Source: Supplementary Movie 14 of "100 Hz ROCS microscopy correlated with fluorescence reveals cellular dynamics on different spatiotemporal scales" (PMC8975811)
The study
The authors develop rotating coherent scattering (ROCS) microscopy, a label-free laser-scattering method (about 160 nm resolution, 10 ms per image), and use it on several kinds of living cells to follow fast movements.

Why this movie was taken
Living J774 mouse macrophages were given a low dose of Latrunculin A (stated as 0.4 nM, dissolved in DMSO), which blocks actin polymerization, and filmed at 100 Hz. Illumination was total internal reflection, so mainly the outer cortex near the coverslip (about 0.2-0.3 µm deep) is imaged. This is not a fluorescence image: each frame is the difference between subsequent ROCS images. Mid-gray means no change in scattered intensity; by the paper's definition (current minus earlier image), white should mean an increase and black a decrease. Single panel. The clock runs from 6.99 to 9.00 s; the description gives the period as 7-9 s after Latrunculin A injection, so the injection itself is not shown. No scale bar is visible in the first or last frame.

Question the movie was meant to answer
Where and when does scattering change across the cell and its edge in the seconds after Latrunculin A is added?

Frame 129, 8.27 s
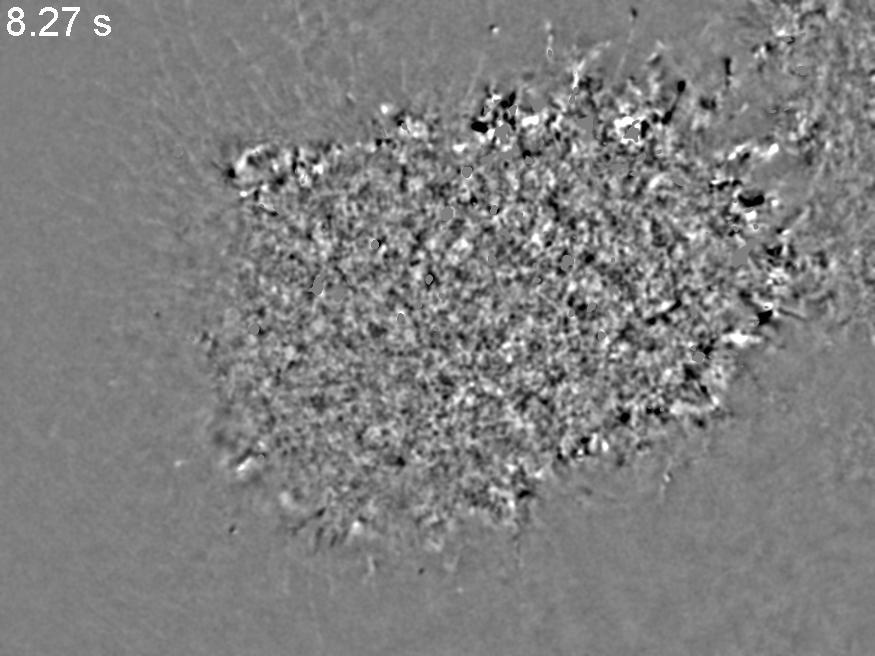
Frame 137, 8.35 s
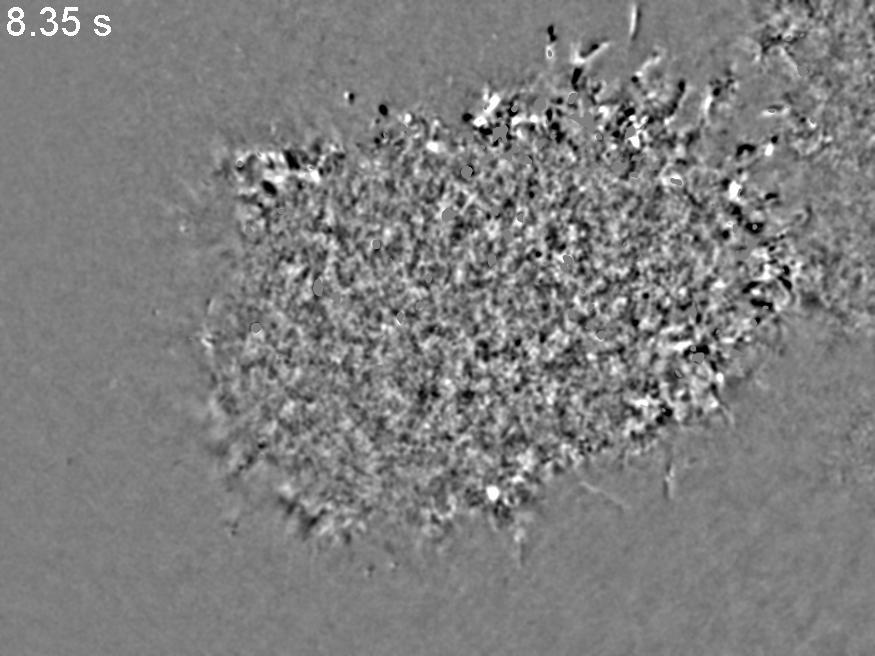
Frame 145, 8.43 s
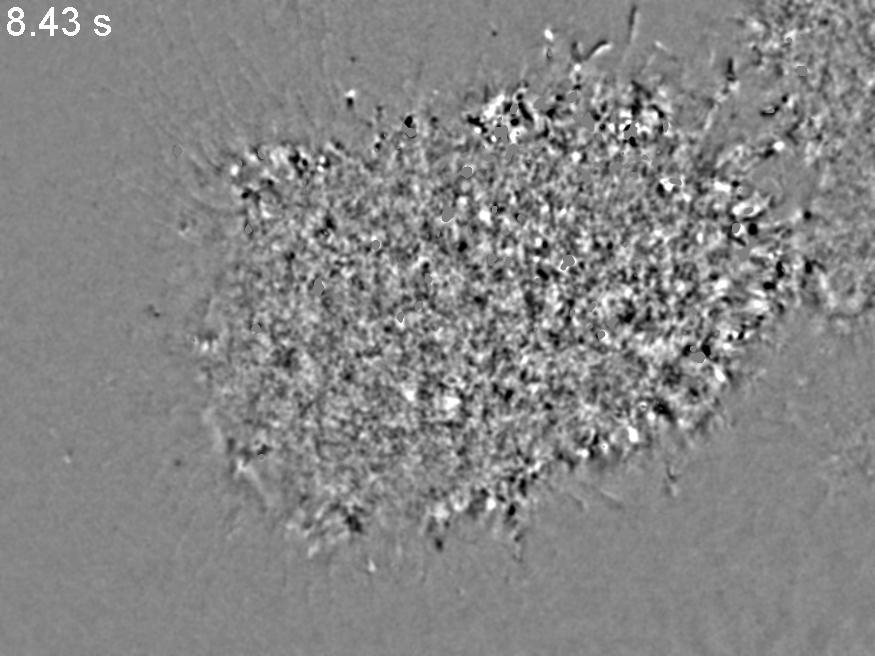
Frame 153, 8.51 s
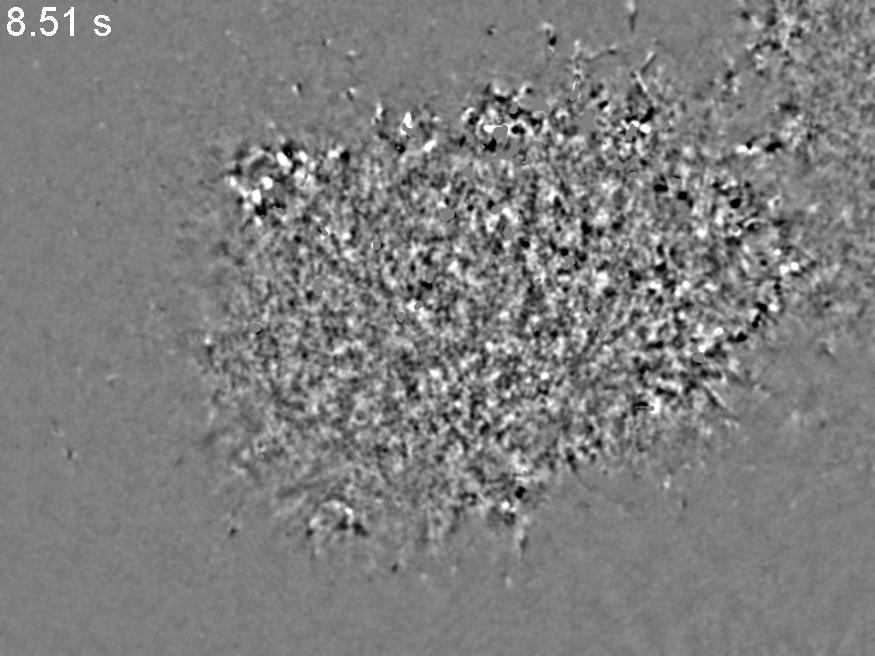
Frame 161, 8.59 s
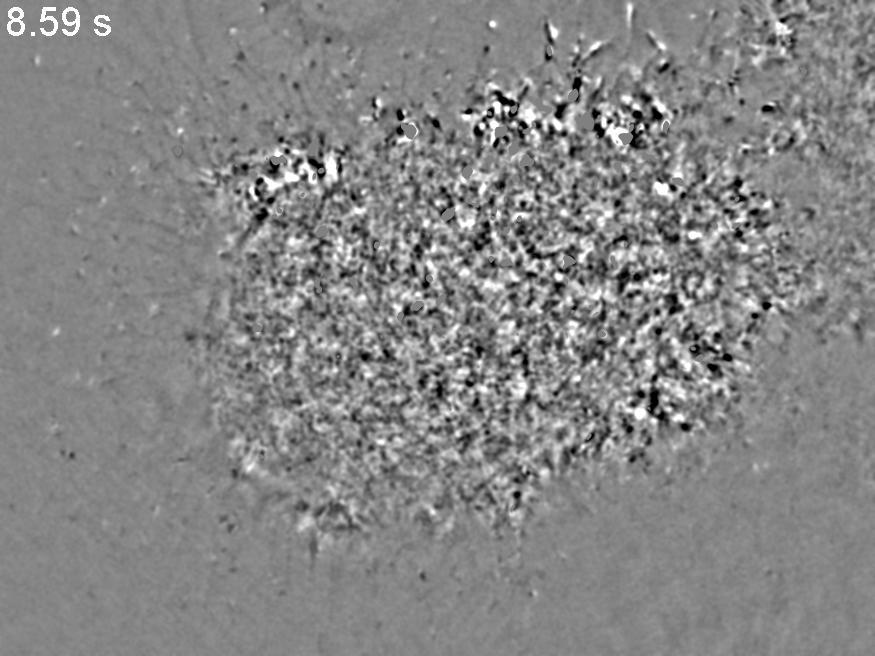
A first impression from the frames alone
The cortex and membrane become more restless before they go quiet. Frames show mixed gain/loss flicker under the main cell strengthening through frames 156-173, then falling everywhere from about frame 174 and ending well below its starting level (notes: about a quarter up, then less than half). Known: Latrunculin sequesters actin monomers, and latrunculin B raises membrane fluctuations over minutes in other cells (cited in notes). Inference: weakened cortex-membrane attachment first frees the membrane, and a second process (tension rise, lift-off, cortical contraction or altered optics) then suppresses motion. Two opposite phases within about 0.5 s are not predicted by simple actin loss, and are very fast for the stated 0.4 nM.

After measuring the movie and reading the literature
Macrophage flicker rises then falls after drug injection
In one macrophage, seconds after a drug was injected, rapid light flicker rose by about a fifth and then fell to about 60% of its starting level; because cell-free areas and a neighbouring cell changed at nearly the same time, the arrival of the injected liquid may be the trigger, but the movies cannot prove the cause.

The flicker change is real, in one cell. Under the macrophage's centre the 10 ms difference signal was steady for 1.2 s (36.3, frame SD 0.75), rose from frame 135 to x1.21 near frame 164, and ended at x0.58. Two corrections are needed. The fall is not universal: the top margin rose to x1.30 and only returned to x1.01. And the cell does not simply go quiet: 10 ms change fell from 36 to 22 while 80 ms change rose from 47 to 82 and was still 56 at the end. Brightness alone does not explain it: in Movie 15 centre brightness stayed within about 6% to 8.96 s while brightness-normalised 40 ms change went from 0.084 to 0.136, then 0.061 at 9.6 s.

The cause is untested. The only control went against a simple solvent explanation: the single DMSO cell stayed flat, without specks or a light step. So neither refutation named by the first reader occurred. Its two-stage membrane story still lacks support, because there is no membrane, tension or actin marker and the change is not confined to the cell. Open glass ended at x0.47 and the neighbour at x0.52; their fast/slow ratio fell as well. In the second latrunculin cell's field, within one 40 ms step, open areas, a static bright object and another cell all dimmed, and the view blurred before slowly recovering. That cell also showed a burst then a fall, though its absolute flicker later returned above baseline. Movie 13 outlines faint filopodia after their raw signal vanished, so apparent retraction is partly lost contrast.

My best guess, about 55%, is arrival of a poorly mixed DMSO bolus with index, osmotic and perhaps focus effects. This is inferred from Methods (2 ul of DMSO stock in 1 ml) and from known actin disruption within 10 s at 5% DMSO or more; published latrunculin B softening took 100-200 nM and many minutes. Against it: the flat control; central flicker starting about 0.2 s before the specks; specks lying mainly in the filopodial zone with no measured drift; and open-area light that may be haze from the cell itself. Genuine shrinkage and margin brightening may occur under any reading.

The paper already reports high activity followed by a minimum, and plots the whole-cell intensity spike. It does not plot the central rise, the timescale shift or the open-area changes. The decisive test is pre-mixed drug against matched DMSO with an arrival dye, fixed focus beads and live F-actin imaging over many cells.

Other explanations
A. Authors' reading: LatA blocks actin assembly, giving filopodial retraction and cortex contraction. For: 2 of 2 LatA cells respond and 1 of 1 DMSO cell does not; margin brightens, filopodia shorten. Against: no marker that liquid reached the single control; open areas, a static object and another cell change too; 0.4 nM is far below the 100-200 nM LatB in PMC7614533, where softening was followed at 15-30 min. About 20%.
B. First reader's sequence: freed membrane, then a second suppressor such as tension or lift-off. For: neither of its stated refutations occurred (DMSO flat, 1 of 1; time course survives crude normalisation, 1 of 1); correlation time lengthens; top margin stays active. Against: no membrane, tension or actin marker; non-cell changes are unexplained. Not excluded. About 10%.
C. Focus or coverslip movement alone. For: Movie 16 LatA field blurs abruptly and recovers slowly. Against: in Movie 12 a small bright object stays compact (its early size is affected by saturation) and the margin in Movie 15 stays sharp while brightening. About 10%; may contribute.
D. Display gain or brightness alone. Against: the lag ratio is gain-independent, regions diverge, centre mean is nearly constant to 8.96 s. About 2%. Remainder: unknown.

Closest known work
Nearest: PMC8975811 (source, opened): same cell and event, high then minimal activity, attributed to LatA. Left as new: only the size and timing of the central rise, the shift from fast to slow change, and the concurrent open-area changes, in one cell.
PMC7614533 (opened, passages): LatB 100-200 nM, MCF-7 cells, fluctuation power up about sixfold between 15 and 30 min; same direction as the first phase, much slower, no quick fall.
PMC4395349 (opened, passages): one-step 5-40% DMSO disrupts actin in HeLa cells fixed 10 s after addition; supports solvent shock as a possible fast trigger, but flicker was not measured and local DMSO here is unknown.
PMC10787898 (opened, passages): trypsin de-adhesion raises basal membrane fluctuations before retraction, then they are regulated; similar order, over minutes.

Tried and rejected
Per-frame contrast stretching: clipping fraction varies and regions diverge. Brightness alone: normalised trace stays biphasic. Lateral stage jump: below 1 pixel. Directed flow of specks: inconclusive, so flow is not claimed. Sweep of a front: biased by black-level clipping, not used. Specks or light step in the DMSO panel: not found; the same measures do detect both in the LatA panel. A first Movie 15 script ran out of memory and was rerun. Searches found no sub-second biphasic latrunculin response; this is weak evidence of absence.

